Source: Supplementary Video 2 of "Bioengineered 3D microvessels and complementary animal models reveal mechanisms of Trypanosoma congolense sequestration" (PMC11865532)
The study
The authors build 3D microvessels lined with bovine brain or aortic endothelial cells in a collagen scaffold, perfuse them with the blood parasite Trypanosoma congolense, and study binding of the parasites to the vessel wall (sequestration) under different flow conditions.

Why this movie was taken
It goes with the perfusion experiments, in which 1.5 million fluorescently labelled parasites were perfused at 10 µl/min for 15 min. It is live imaging during perfusion of a brain microvessel, part of a 13 × 13 branched grid of 120 µm vessels. Parasites are green (the Methods name the dye CFDA-SE); no endothelial marker is listed. The strain (1/148 or IL3000), the exact position in the grid, the local wall shear stress and the flow direction are not stated. Single panel, 20 frames; the printed clock runs from 0 to 380 ms, so about 20 ms per frame if evenly spaced. Scale bar 50 µm.

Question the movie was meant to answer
How do the parasites behave inside a brain microvessel while fluid is being perfused through it, and where in the vessel are they?

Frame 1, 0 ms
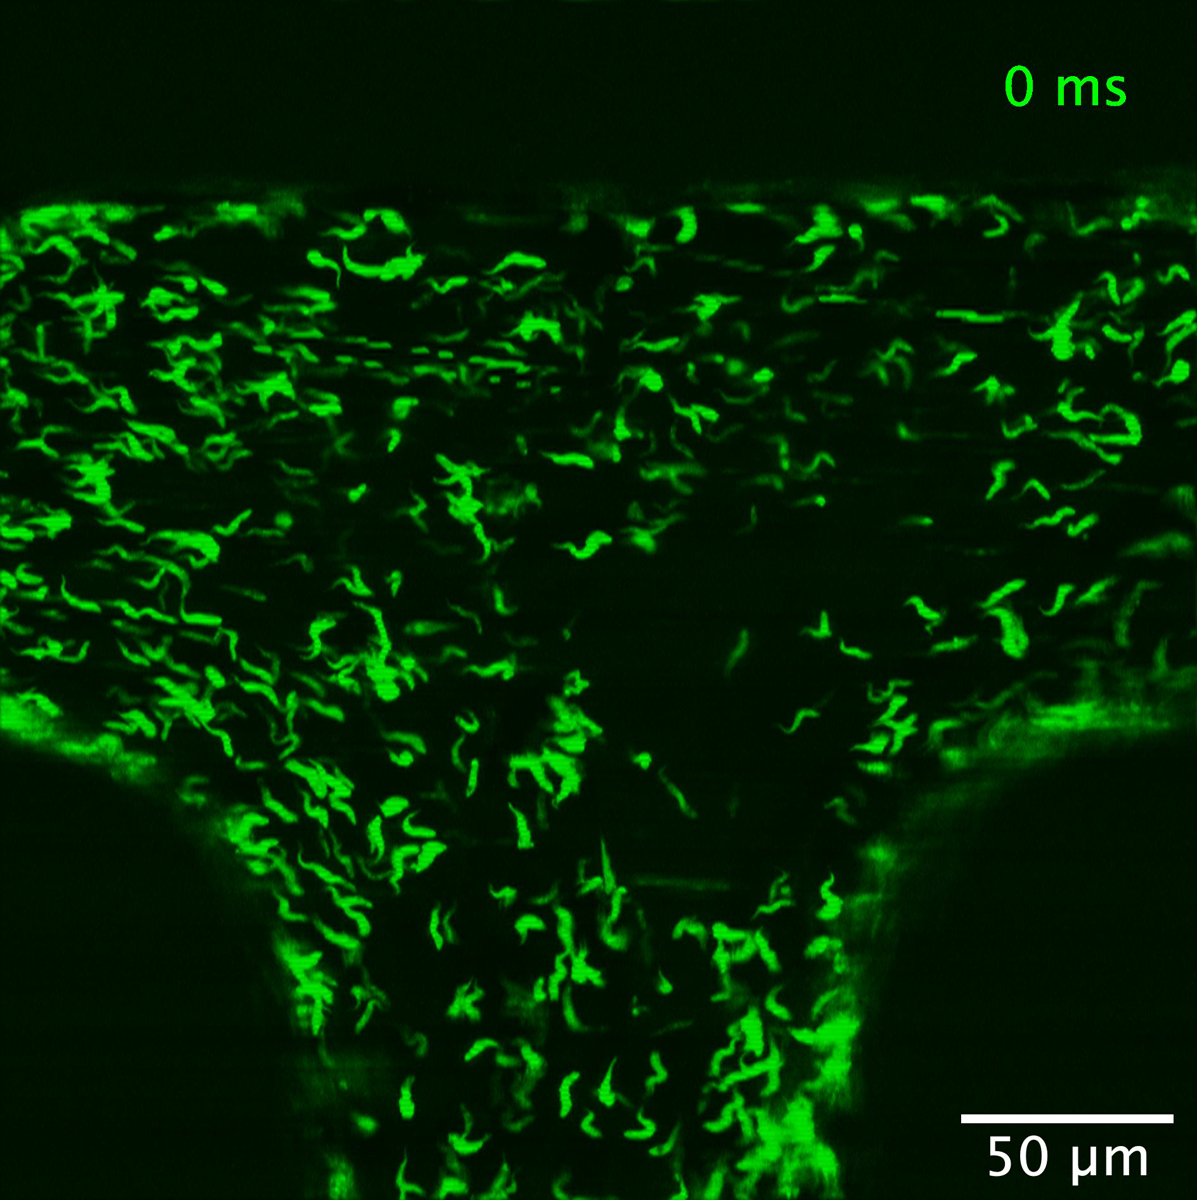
The system is a branch point in a 120 µm vessel, where bovine brain endothelial cells line a channel in collagen and *Trypanosoma congolense* is carried past them in the perfused medium. The endothelium is unlabelled, so the parasites themselves outline the lumen. CFDA-SE becomes fluorescent and is retained inside the cells, so it marks parasite bodies but does not report binding. From other work, *T. congolense* stays within vessels and attaches to endothelium by its flagellum, with the body free to beat; attachment must withstand the drag of flow. The movie asks which parasites hold position and which are swept along.

Parasites already crowd the junction. Many are sharp, wavy single cells roughly 10–15 µm long, while others form small clumps, and dense bands follow the walls and the curved shoulders of the side branch. The middle of the junction, toward its downstream or upstream side (flow direction is unknown), holds fewer cells. Well-resolved bodies are probably slow or attached, whereas the thin streaks and rows of dashes along the main vessel are probably parasites carried fast enough to smear during scanning. One frame cannot prove either, nor separate parasites on the near or far wall from those suspended in the lumen.

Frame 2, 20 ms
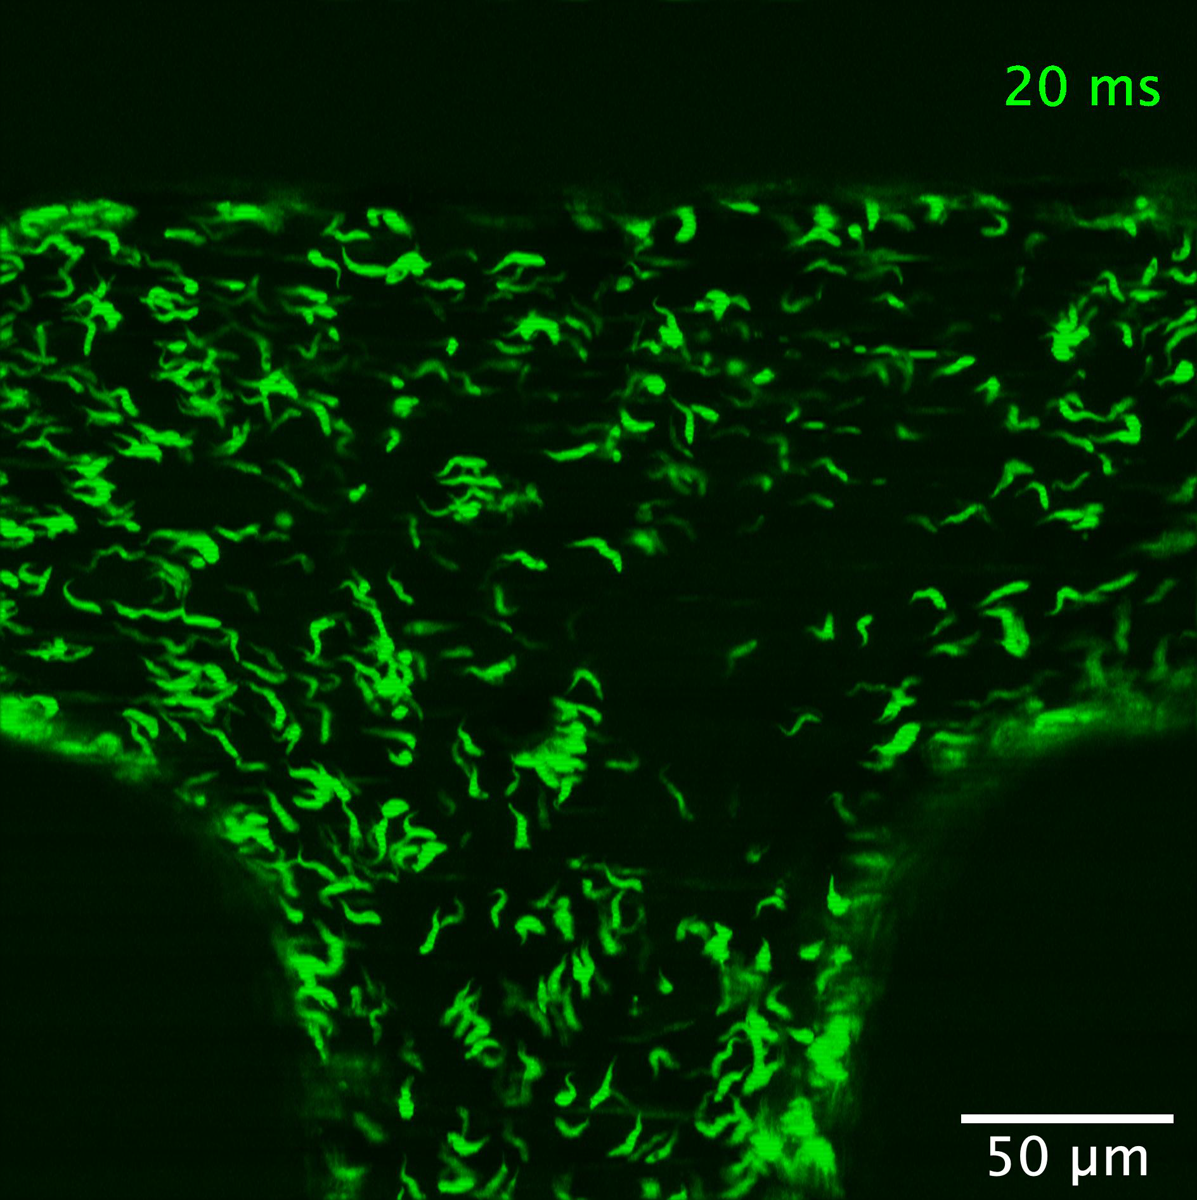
Most of the parasites in the junction are holding position against the flow while their bodies keep beating, which supports the earlier guess that the sharply resolved cells are attached or nearly so. Single cells in the sparse middle and along the shoulders stay within about a body length of where they were, yet bend or tilt differently. The central clump also stays put as its splayed bodies regroup. A swimming *T. congolense* has been measured beating at about 6 Hz, more slowly than other trypanosomes [PMC4752354], so 20 ms would cover only a fraction of one beat. Reshaping without displacement is what tethered, beating cells should show, but drag bending them, or slow cells near the wall, could look similar over one interval.

A second population is moving: the row of dashes and long streaks in the main vessel have gone, and different streaks have appeared elsewhere in it. These are probably parasites carried by the medium, too fast to match between frames, so they do not yet reveal flow direction.

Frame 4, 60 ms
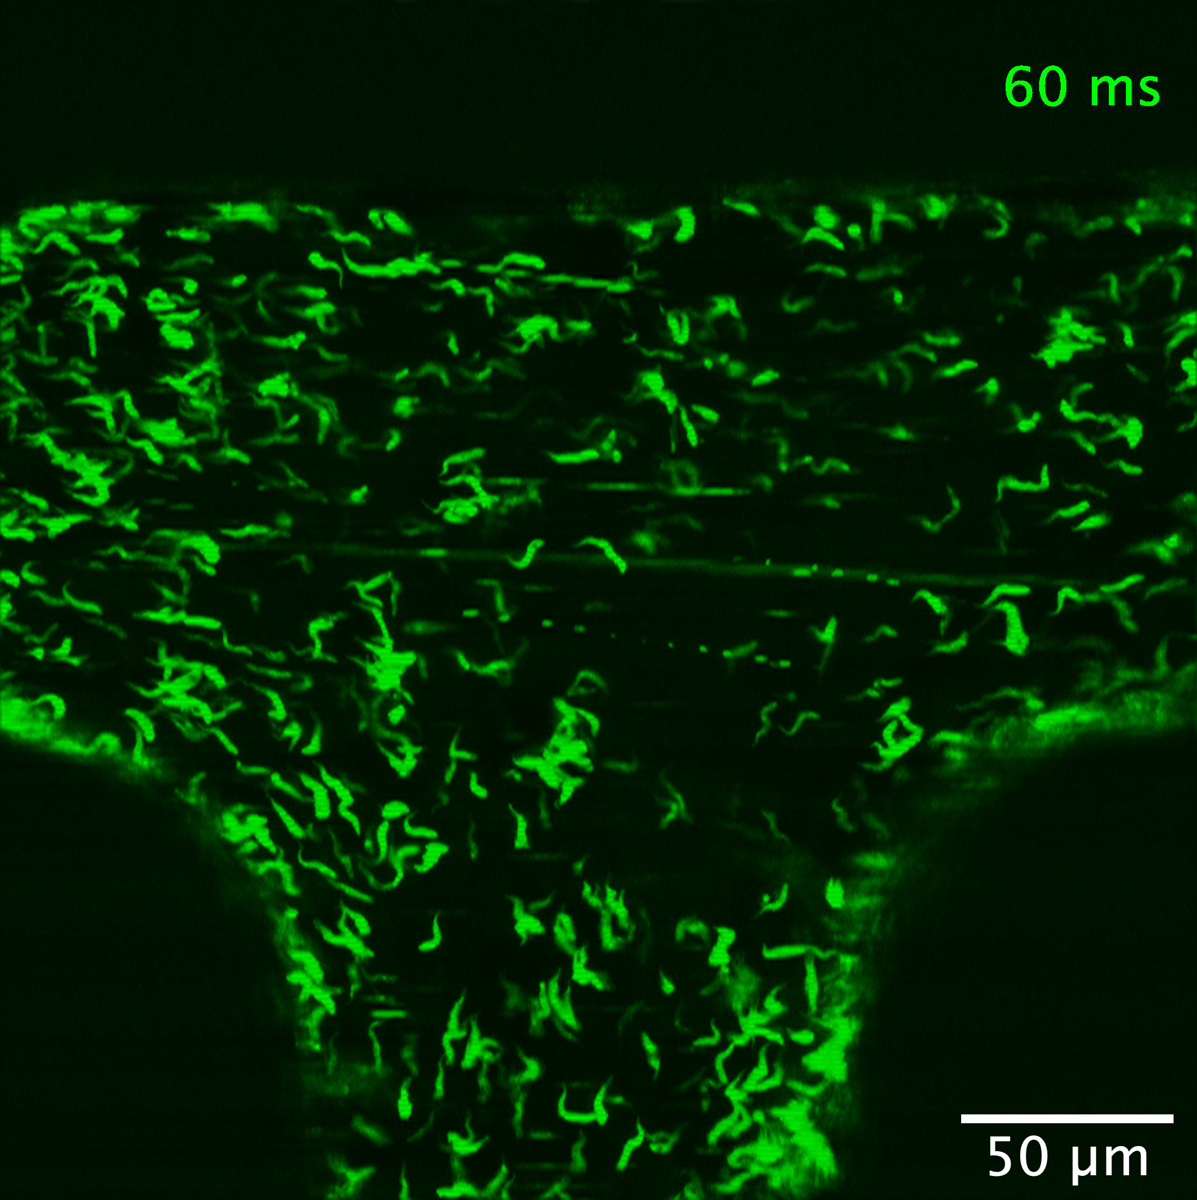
The parasites now separate clearly into two populations: beating cells that keep their places, and others carried past by the medium. Over 40 ms the central clump in the branch mouth, the knot on the opposite, less crowded shoulder and most single cells nearby stay put while their bodies bend, so they remain within about a body length for three frames. That strengthens the case for tethering to the endothelium, though no attachment point is resolved.

In the main vessel a faint streak runs almost the full width of the view, and a row of dots about 75 µm long passes over a cell that does not move. Both probably trace single suspended parasites in faster lumenal flow, with the held cells in slower fluid at the wall. Each successive dot lies one scan line further from the outer wall, so line-by-line scanning can produce the slight tilt of the row, which therefore does not report a curved path. Near the side-branch mouth, a second wavy cell appears beside a held one; it may have arrived or entered focus.

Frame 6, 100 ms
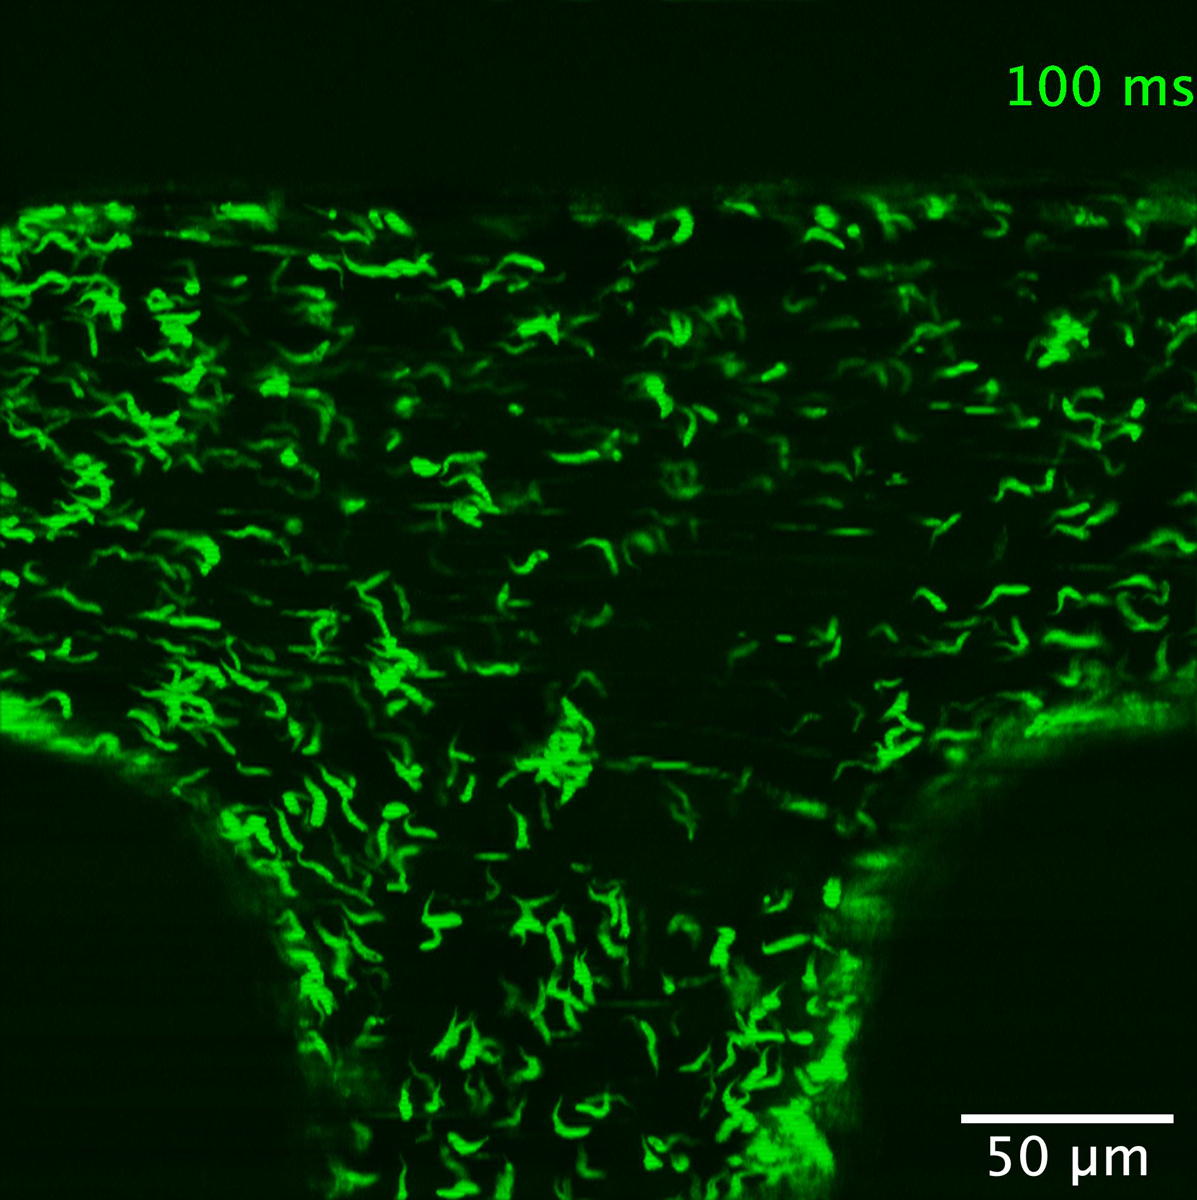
The medium is now seen carrying a slow parasite through the held population, the first clue to flow direction. Near the edge of the crowded shoulder that faces the sparser junction, a compact body leaves its neighbours and shifts about 16 µm in 40 ms, deeper into the side branch, ending against a held cell. It is visible midway at 80 ms, as a curled body, so this is probably one cell; by the printed clock it moves at about 400 µm/s. *T. congolense* swims at around 20 µm/s [PMC4752354], so drag is the likelier cause, and local flow probably runs into the branch. Whether it attaches, snags or passes cannot yet be told.

A faster parasite probably leaves the dashed arc from the central clump toward the opposite shoulder, though scanning contributes to its slope.

Most other parasites, including the central clump, keep their places while bending. They have now done so for 100 ms, whereas the loosened cell crossed more than a body length in less than half that time, so their persistence favours tethering over slow drift.

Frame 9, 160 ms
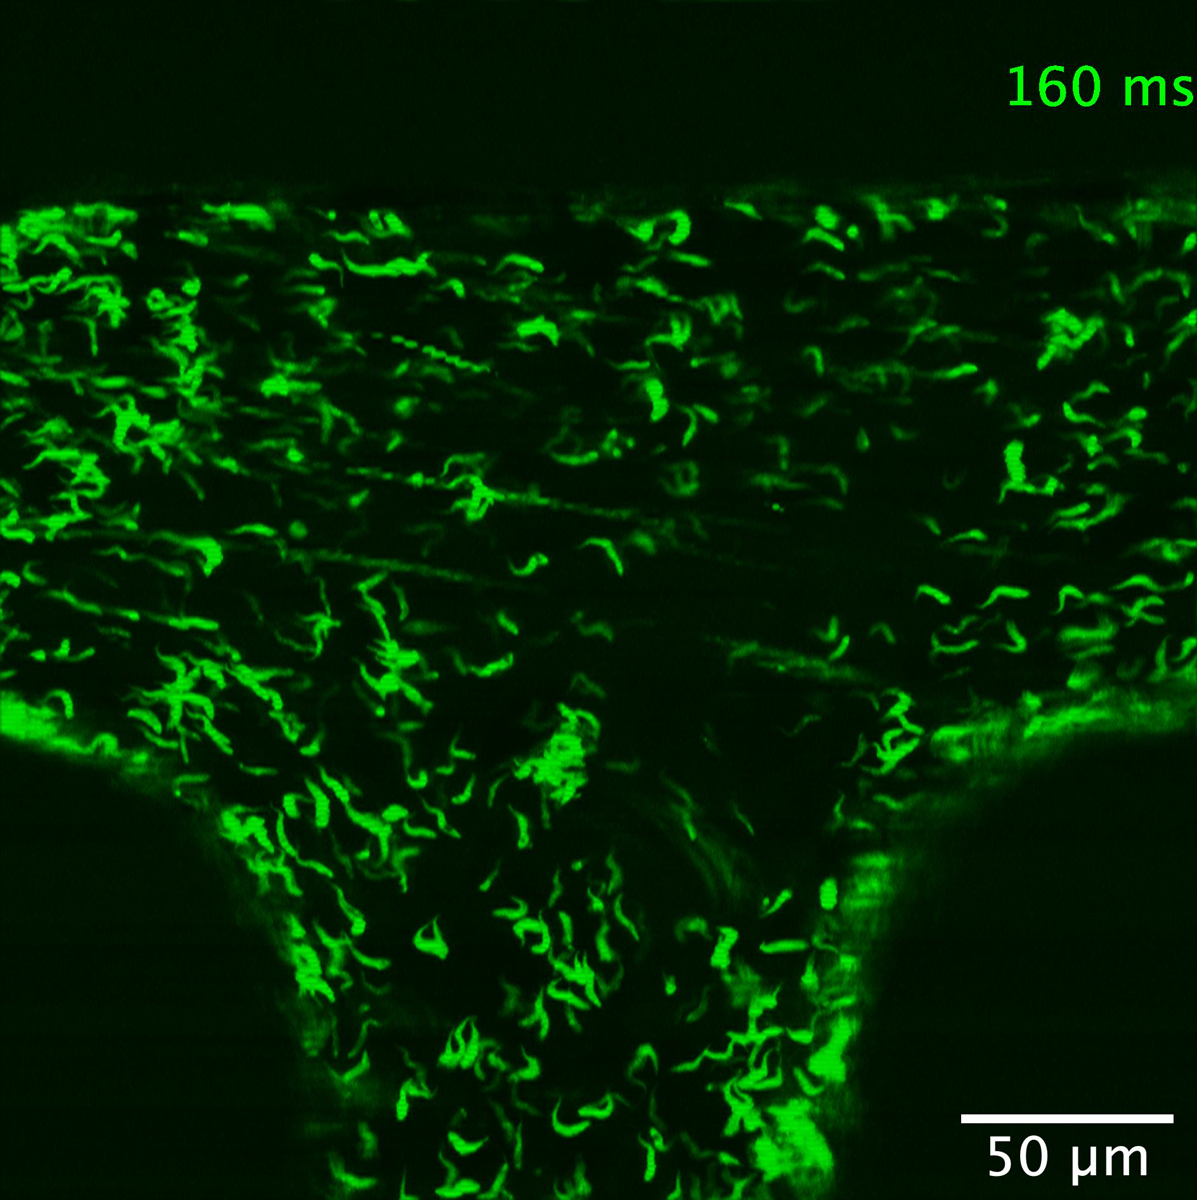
The held population is still mostly static while suspended parasites keep passing, but its membership changes slightly at the edges. The compact cell that drifted into the branch now stays folded against the held cell it met, from 120 to 160 ms, so it has probably been caught. In the more crowded arm, a bright, compact body appears beside a tangled clump at 140 ms, and by 160 ms the clump has an extra loop there, so another drifting parasite has probably caught on held cells. In the opposite arm, a bright body appears beside a held wavy cell at 160 ms. A compact cell next to a mid-vessel clump at 100 ms is missing there at 120 ms, when a bright knob sits on the clump itself, about 12 µm toward the less crowded arm; the knob is gone by 140 ms, so this cell probably brushed past. Refocusing or reorientation could mimic some of these.

At 160 ms a long streak crosses that mid-vessel clump, which stays put, suggesting that fast parasites travel at another depth. Faint arcs curve from the junction into the side branch, consistent with the inflow inferred earlier, though their shape alone cannot give direction.

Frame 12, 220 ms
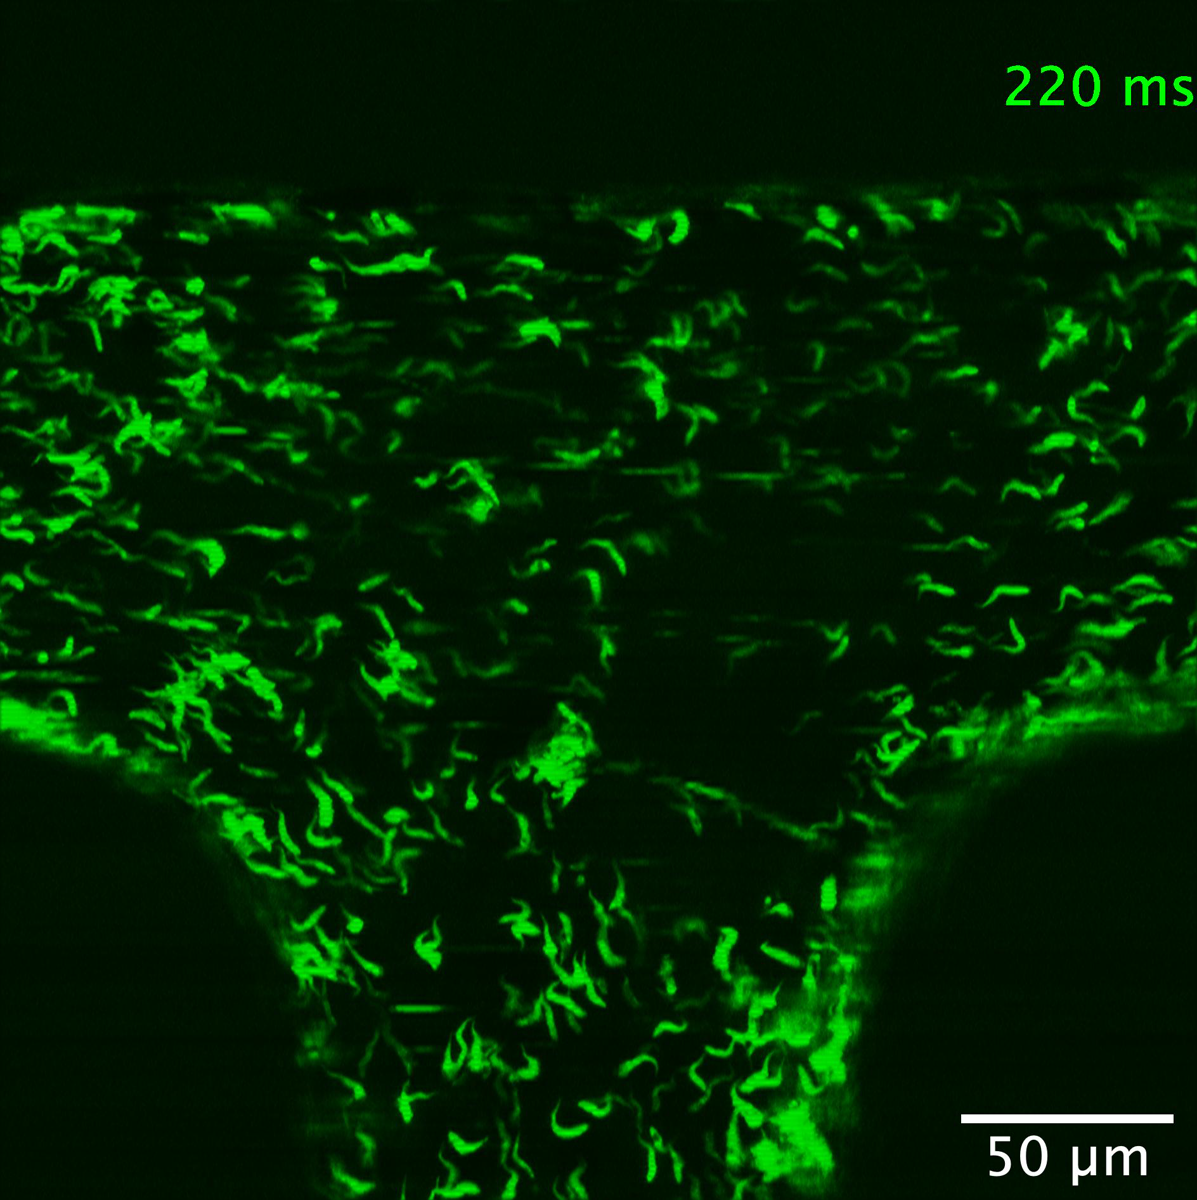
A parasite that arrived in the less crowded arm is probably being captured, while faster ones pass beside and over the held cells. The bright body first seen there at 160 ms shifts about 10 µm away from the junction by 220 ms and swings from across the vessel to along it, its thinner end pointing back toward the junction. This is what a cell would do if it held on at one end while flow from the junction pulled the rest downstream; two different cells could also give this sequence.

At 200 ms a dotted arc runs about 50 µm from the central clump, bending into the branch. The sideways step between successive scan lines falls from about 4.5 to 1.5 µm along it, which uniform motion of a straight body would not produce, so the parasite was probably turning or slowing at the branch mouth, or its own body was curved. At 220 ms a streak from the same area heads for the opposite shoulder, overlying a wavy cell that keeps its place. Faint wavy cells in the sparse mid-junction remain where they were under such streaks, and the central clump still only reshapes.

